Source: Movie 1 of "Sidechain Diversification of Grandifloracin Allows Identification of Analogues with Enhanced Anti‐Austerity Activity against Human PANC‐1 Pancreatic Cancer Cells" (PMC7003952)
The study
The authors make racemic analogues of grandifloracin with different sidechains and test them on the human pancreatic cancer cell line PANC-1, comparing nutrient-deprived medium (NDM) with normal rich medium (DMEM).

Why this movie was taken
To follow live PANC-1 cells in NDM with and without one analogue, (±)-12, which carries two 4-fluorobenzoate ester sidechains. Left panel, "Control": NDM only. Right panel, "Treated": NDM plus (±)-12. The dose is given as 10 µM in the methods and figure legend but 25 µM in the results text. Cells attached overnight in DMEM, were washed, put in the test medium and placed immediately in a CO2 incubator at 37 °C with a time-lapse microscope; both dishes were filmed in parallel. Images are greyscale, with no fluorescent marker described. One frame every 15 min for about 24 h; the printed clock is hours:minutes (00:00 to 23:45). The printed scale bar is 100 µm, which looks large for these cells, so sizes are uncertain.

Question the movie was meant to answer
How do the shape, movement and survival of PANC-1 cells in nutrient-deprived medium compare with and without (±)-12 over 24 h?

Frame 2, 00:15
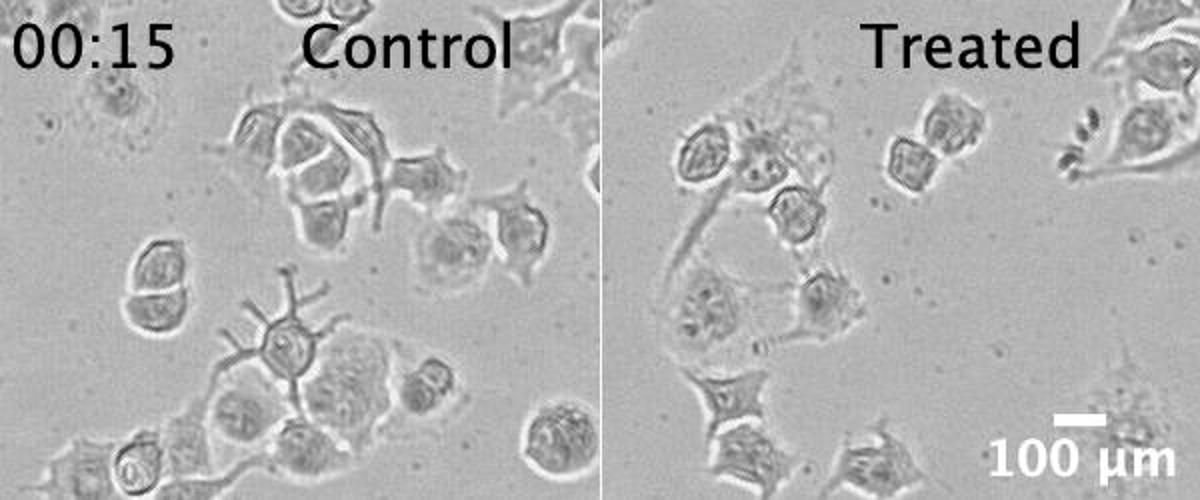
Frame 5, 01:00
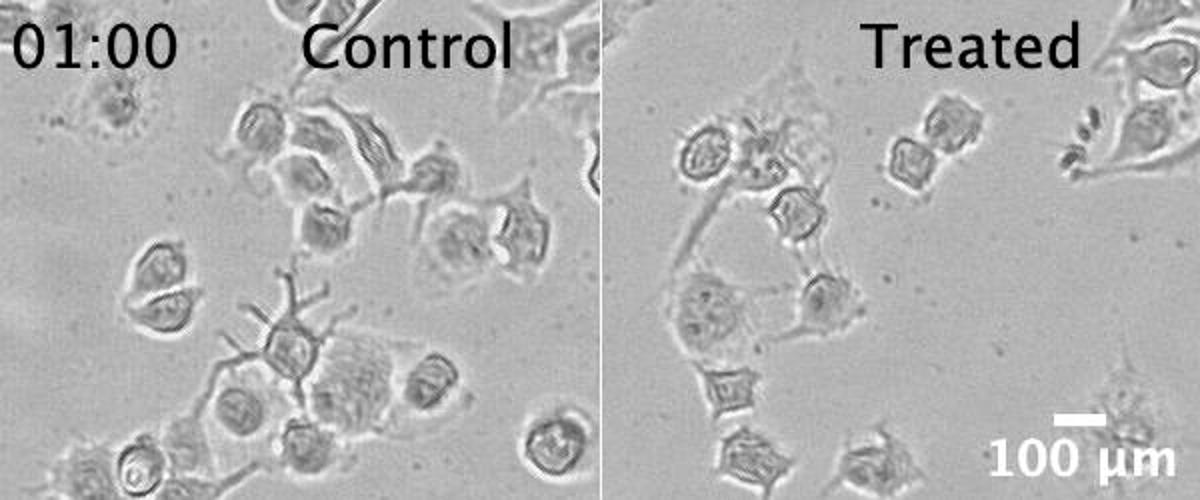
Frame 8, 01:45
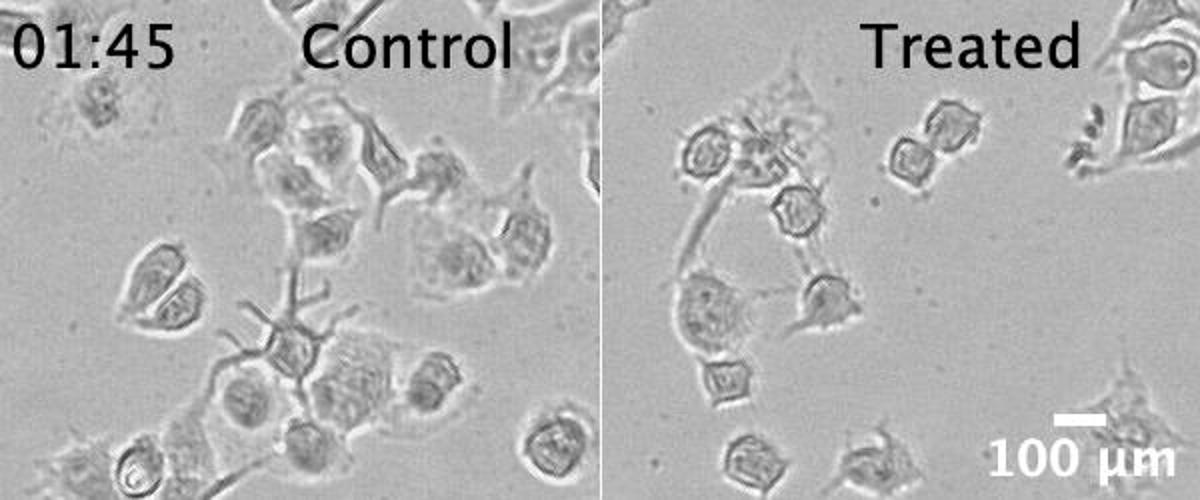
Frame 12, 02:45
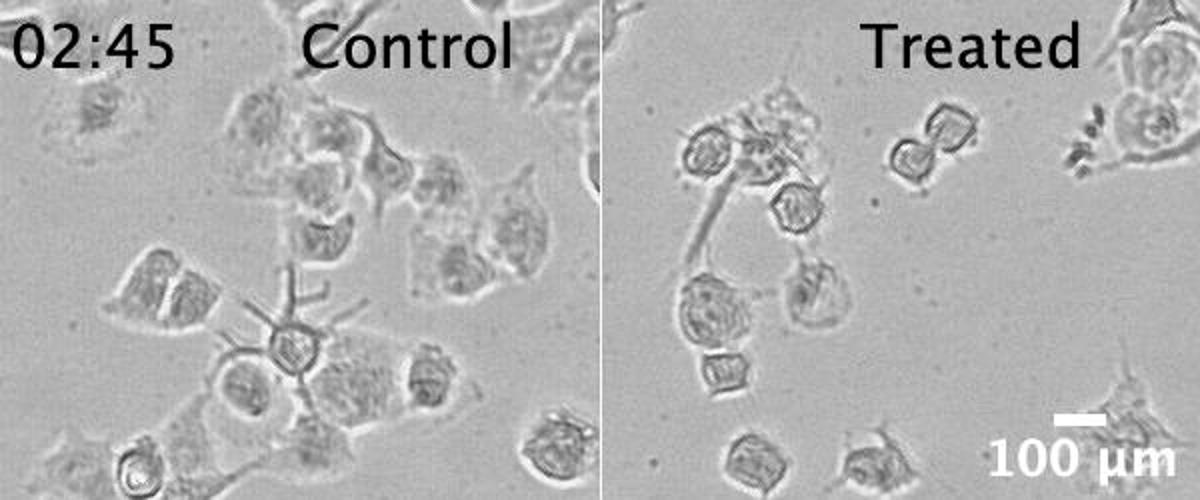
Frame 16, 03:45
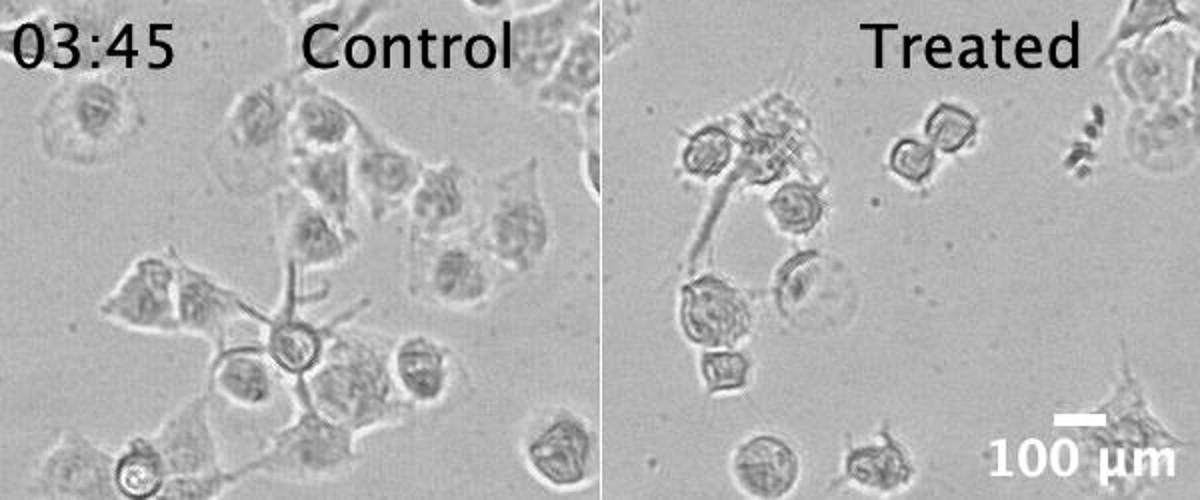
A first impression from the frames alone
Treated cells lock into rigid, spiky or boxy shapes for hours, then lose them within one to a few frames. Seen: the upper pair keeps crisp, box-like outlines until about 08:45, the spiny cluster and tail until 06:15, and the angular cell until about 11:00. Each then rounds, collapses or swells, often within 15-30 min. Control cells change their outlines over the same hours. Inference: the compound may first stop cytoskeletal turnover while volume control survives, a rigor-like state, and death may come later as a threshold event. Known: ATP loss can halt actin turnover before membrane failure. The silent phase differs from cell to cell by many hours, which neither the background nor a simple dose-time model explains.

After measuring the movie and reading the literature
Drugged starved cells go still, then fail
In one filmed dish of starved pancreatic cancer cells given the compound, 11 of 12 measured cells or cell parts became stiller than any of 10 untreated ones, 8 of them for at least two hours, before each collapsed or ballooned at its own time between about 2 and 11 hours.

No test of cause can be run on this grey movie, and there is no second movie. What follows is a description of one treated and one control field.

Untreated PANC-1 cells in starvation medium keep crawling and reshaping for a day. Treated cells draw in during the first hours: the square pair loses a fifth of its footprint by frame 10 and then holds it, and the lower square cell halves. Outlines turn dark and crisp while debris in the same field shows no focus change.

They then go quiet. With equal windows, translation removed, and each treated window cut off before its own failure, 11 of 12 were stiller in their last hour than any control window in its stillest hour (0.006-0.020 against 0.029). Eight of 12 held below 0.02 for at least two hours; none of 10 controls did so for a single step. The exceptions matter: the corner cell never passed the control limit, and the four windows failing by 3.5 h had runs of only two to seven steps. In frames 2-9 the stillest control overlaps the treated range, so "locked from the start" is wrong. Slow creep, rounding and texture change continue. Decelerating contraction fits better than rigid lock.

Failure follows in 12 of 12 windows, as blebs, collapse of the tail, or a pale balloon, between 2.0 and 11.0 h, median 5.9 h. Several change within one to four frames, but left cluster and upper box take longer. The first reader's times hold, including the angular cell at 11:00. Two control bodies show a lump or brief disruption, but neither balloons. Some treated windows touch, so they are fewer than 12 independent cells.

Rigor from ATP loss is possible. A respiration inhibitor in starved PANC-1 is reported with ATP near a tenth within an hour. Direct action on contractility, or early fixation-like death, would also give still cells, though continued contraction argues against simple fixation. The spread of failure times needs no special threshold, and my lock-failure correlation was circular.

The source paper already gives the outline: mobility inhibited within 30 minutes, death within 4 h and after 8 h, with swelling and leakage. Figure 9 shows three stills, Figure 8 the 24-h stain, and the SI lists no live imaging. Related movies of starved PANC-1 with other compounds report shrinkage and rounding, then blebbing. What remains new is the per-cell course and timing. Washout or glucose rescue during the quiet phase, with an ATP sensor, would test the cause.

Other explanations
1. Direct effect on contractility or cytoskeleton without energy loss. For: early contraction, spikes, retraction. Against: nothing here separates it. Likelihood 0.25.
2. Cells already dead or fixed-like (for example cross-linking by a reactive enone), with late rupture. For: stillness near that of debris (0.005). Against: contraction, rounding, changing texture and a 17-px shift of the low square before failure. Likelihood 0.2.
3. Wash or starvation retraction, or compact cells being still anyway. Against: control had the same wash and 0 of 10 windows were as still; only one control is shape-matched. Likelihood 0.05.
4. Imaging artefact. Against: checks. Likelihood 0.02.
5. On the timing only: spread of failure times is ordinary cell-to-cell variability rather than a special threshold. Compatible with all the above and the default reading; 0.8.

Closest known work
Nearest: PMC7003952 (source, opened): same movie; reports mobility loss, then death. Left as new: only the per-cell timing and the measured contraction-plateau-failure course.
PMC7911922 (passages opened): PANC-1 in NDM with a flavone, 15-min imaging; shrinkage and rounding after 8 h, blebbing after 11 h. Same order, slower; no motility freeze in passages read.
PMC12252234 (passages opened): calliviminone A in NDM; shrinkage and rounding within 12 h, blebbing at 24 h. No single-cell plateau in passages read.
PMC5666428 (passages opened): complex III inhibitor, starved PANC-1 and A549; fast ATP loss, necrosis, no caspase-3 or PARP cleavage in A549. No time-lapse in passages read.
PMC4109319 (passages opened): QC2 oncosis in liver cancer cells; blebbing then swelling, cytoskeleton loss. No long quiet phase described.
PMC4381583 (passages opened): 2-DG, not oligomycin, cuts cancer-cell motility; not starvation or death.

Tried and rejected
Focus or drift as cause of crisp outlines: rejected. Angular cell time as a frame-11/11:00 mix-up: rejected; the lower corner cell fails near 02:30 but the one above it at 11:00-11:15. Compact controls being equally still: rejected after frame 9, not in frames 2-9. Whole-panel tile fractions as evidence for the quiet phase: dropped, contaminated by failed cells. Lock time predicting failure time (Spearman 0.87): dropped as circular, since lock was defined backwards from failure. Swelling volumes: not quoted, because segmentation misses thin blisters.

